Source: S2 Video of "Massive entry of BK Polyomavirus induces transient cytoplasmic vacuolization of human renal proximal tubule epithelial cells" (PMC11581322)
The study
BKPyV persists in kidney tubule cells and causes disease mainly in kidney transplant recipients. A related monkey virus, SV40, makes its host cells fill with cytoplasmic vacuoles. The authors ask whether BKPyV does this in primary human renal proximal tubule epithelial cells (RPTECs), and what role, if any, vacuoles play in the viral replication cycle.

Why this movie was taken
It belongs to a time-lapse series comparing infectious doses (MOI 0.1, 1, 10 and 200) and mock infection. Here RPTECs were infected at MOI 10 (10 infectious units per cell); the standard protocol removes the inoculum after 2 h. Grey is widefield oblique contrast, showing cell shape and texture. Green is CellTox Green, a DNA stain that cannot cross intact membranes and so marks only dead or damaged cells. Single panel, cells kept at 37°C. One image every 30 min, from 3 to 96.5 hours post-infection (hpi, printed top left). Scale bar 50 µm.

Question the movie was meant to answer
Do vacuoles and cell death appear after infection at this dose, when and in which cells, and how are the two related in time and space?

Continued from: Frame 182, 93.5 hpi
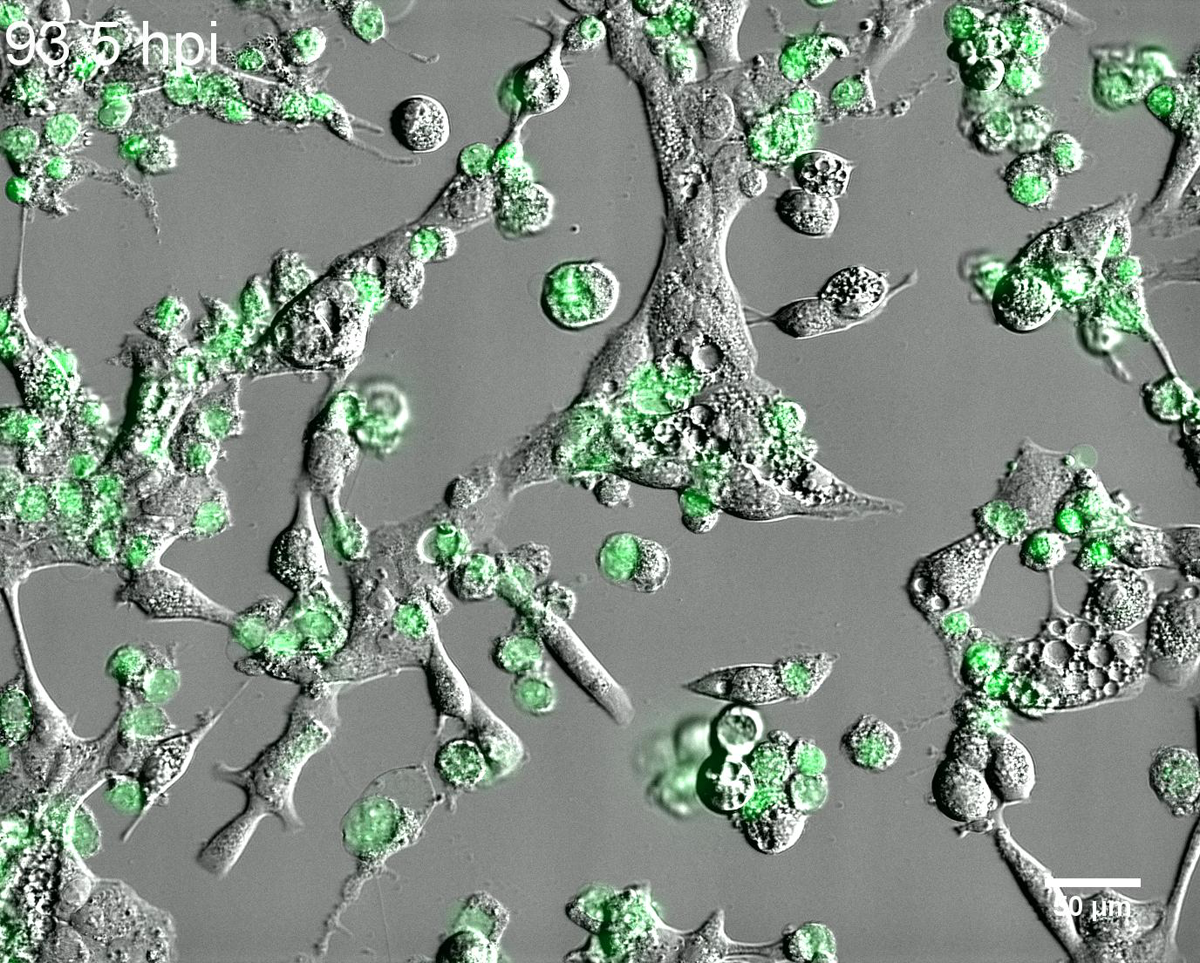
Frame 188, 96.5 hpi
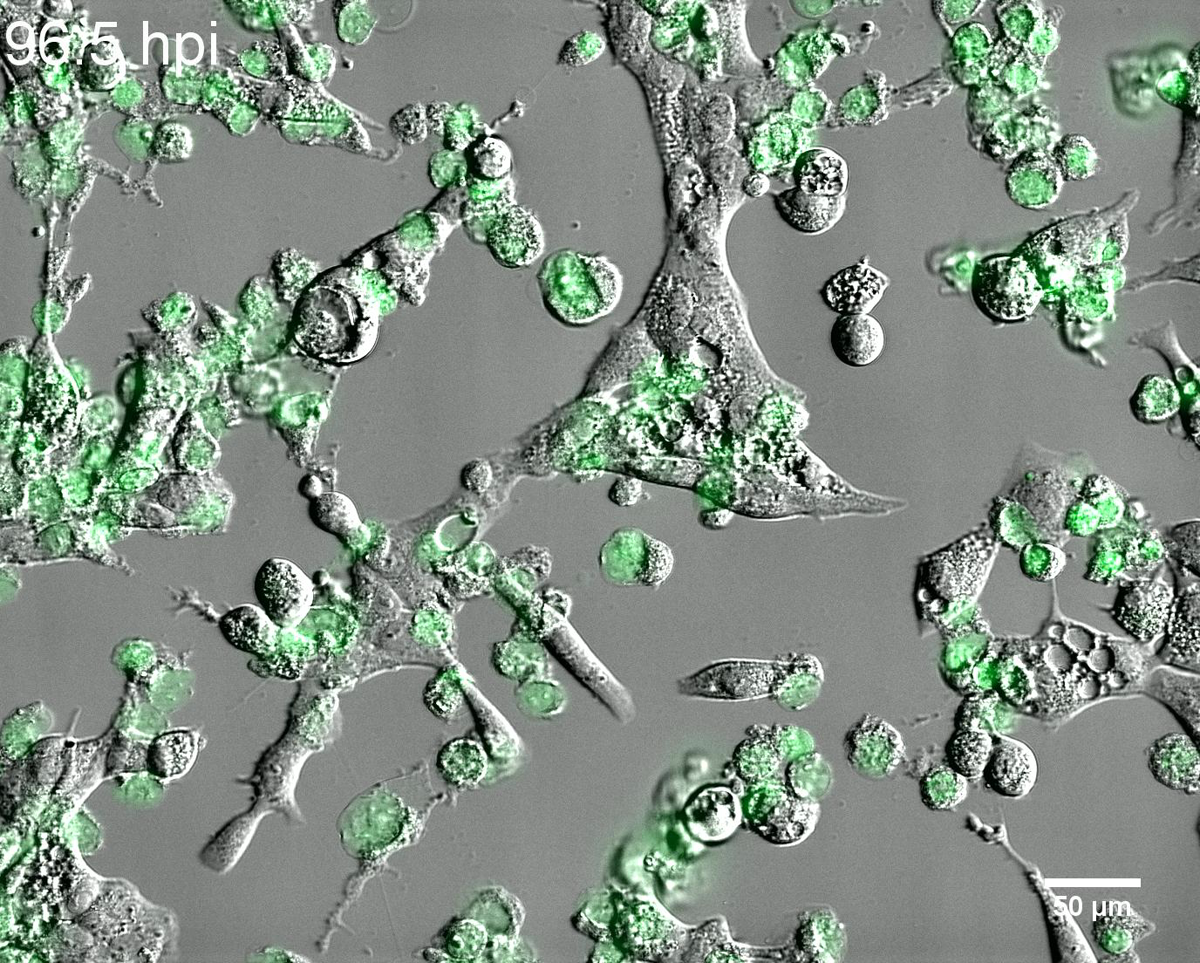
The infected network is still failing by lost anchorage, with rupture following in some cells. Beside the left-hand corpses, a granular cell lost its upper tether around 94.5 hpi, rounded and blebbed, while its neighbour detached and recoiled by 96.0 hpi. Above them, a corpse-bearing cell blebbed violently at 96.0 hpi and shrank to a small ball. All three still exclude CellTox Green. Farther right, a cell that blebbed at 95.0 hpi is now dye-positive.

Vacuoles persist through rounding. The foamy cell at upper left of centre balled up by 94.5 hpi and now holds a very large crescent-edged space, perhaps fused vacuoles or an engulfed cell. The lower-right foamy cell appears sealed and holds fewer, clearer vacuoles, which fusion could explain.

Overall, conspicuous vacuoles came late, often beside corpses, consistent with progeny or late infection rather than entry. Death needed no obvious foaming, and foamy cells often survived for hours. In the mock-infected movie of the same series, cells at this time still form a dense sheet with only about five dye-positive bodies and no obvious foamy patches, against more than a hundred here, so both effects depend on infection; which viral step causes each is not shown by this movie.

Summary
Infected RPTECs crawled, probably divided and closed into a nearly continuous sheet by 27 hpi, with no widespread vacuolation while incoming virus was presumably moving through endosomes and ER. Two cells inside the field lost membrane integrity between 35 and 36 hpi. Death accelerated after 45 hpi, to about 25 visible corpses by 51 hpi and 40 by 55 hpi, which fits the expected first release of progeny. Vacuoles appeared in CellTox-negative cells, mostly beside corpses, from about 44–47 hpi, then coarsened, some exceeding 10 µm.

Lysing cells probably expose neighbours to concentrated virus whose VP1 binds gangliosides at the cell surface. In SV40-infected monkey cells, released progeny binding to GM1 triggers vacuoles, although VP1 does not accumulate inside them [PMC4807364]. The neighbours' own late infection could contribute.

From about 60 hpi adhesion failed widely. Cells retracted, tore their tethers, rounded and often ruptured, after lags from under an hour to many hours. By 96.5 hpi the sheet was reduced to strands and corpse-laden clumps, though some foamy cells remained sealed.

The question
The movie answers the when and where, and partly the how. Both vacuoles and death appear late at this dose. Isolated deaths came first (35–36 hpi), then clustered deaths with vacuolation in living neighbours (44–55 hpi). At lower left a cell beside a new corpse held vesicles by 44.0 hpi, was foamy by 45.5, detached and ruptured at 50.0. Right of centre, at 57.5–61.5 hpi, cytoplasm foamed beginning beside a corpse. Frames at 55.0 and 68.5 hpi show the spatial association, but one upper-left cell foamed at 46–47 hpi beside a still-sealed round cell. Vacuolation was neither required for death nor promptly lethal, although foamy cells were followed to rupture at 50.0, 80.0 and 82.5 hpi.

Other movies of the series add controls. Mock-infected cells keep their sheet with about six or fewer dye-positive bodies in the sampled frames and no obvious foam, so both effects depend on infection. About 25 corpses were reached by 51 hpi here, but only between 64 and 71 hpi at MOI 1. At MOI 200 many cells foamed as early as 7–15 hpi and looked mostly clear by 39 hpi, before the main wave of death, so incoming particles may suffice at very high dose and vacuolation can be survived. At MOI 0.1, the field with neutralising antibody had fewer foamy cells and fewer dye-positive bodies at 82 hpi (about 14 against 23) than the one without. That favours released virus as the trigger, but is one field each. None of these movies marks which cells are infected.

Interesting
1. Detached cells can stay sealed for hours: one right of centre was round by 52.5 hpi and ruptured at 59.0, and the large round cell in the central gap at 79.0 hpi ruptured only by 81.5. They might carry virus away intact, like the infected "decoy cells" shed in patients' urine. The delay is clear; its role is a guess. Test: collect floating dye-negative cells, stain for T antigen and VP1, and assay infectivity.

2. Vacuoles may remodel reversibly: one foamy cell's became finer from 75.0 hpi before it died, while the lower-right cell's became fewer and clearer by 96.5 hpi. Fission, fluid loss or fusion could explain this; confidence is moderate because contraction and overlap hide vacuoles. Test: image labelled endolysosomal membranes and a fluid-phase dye in 3D, adding VP1-neutralising antibody after foam has formed.

3. A lower-left cell's enlarged, dye-filled nucleus had a bright rim and internal strands at 71.0 hpi, then lost about a sixth of its area by 73.5 hpi. Viral replication may displace host chromatin, but death could do so too; confidence is low. Test: image live tagged histone and viral DNA before rupture, against uninfected dying cells.

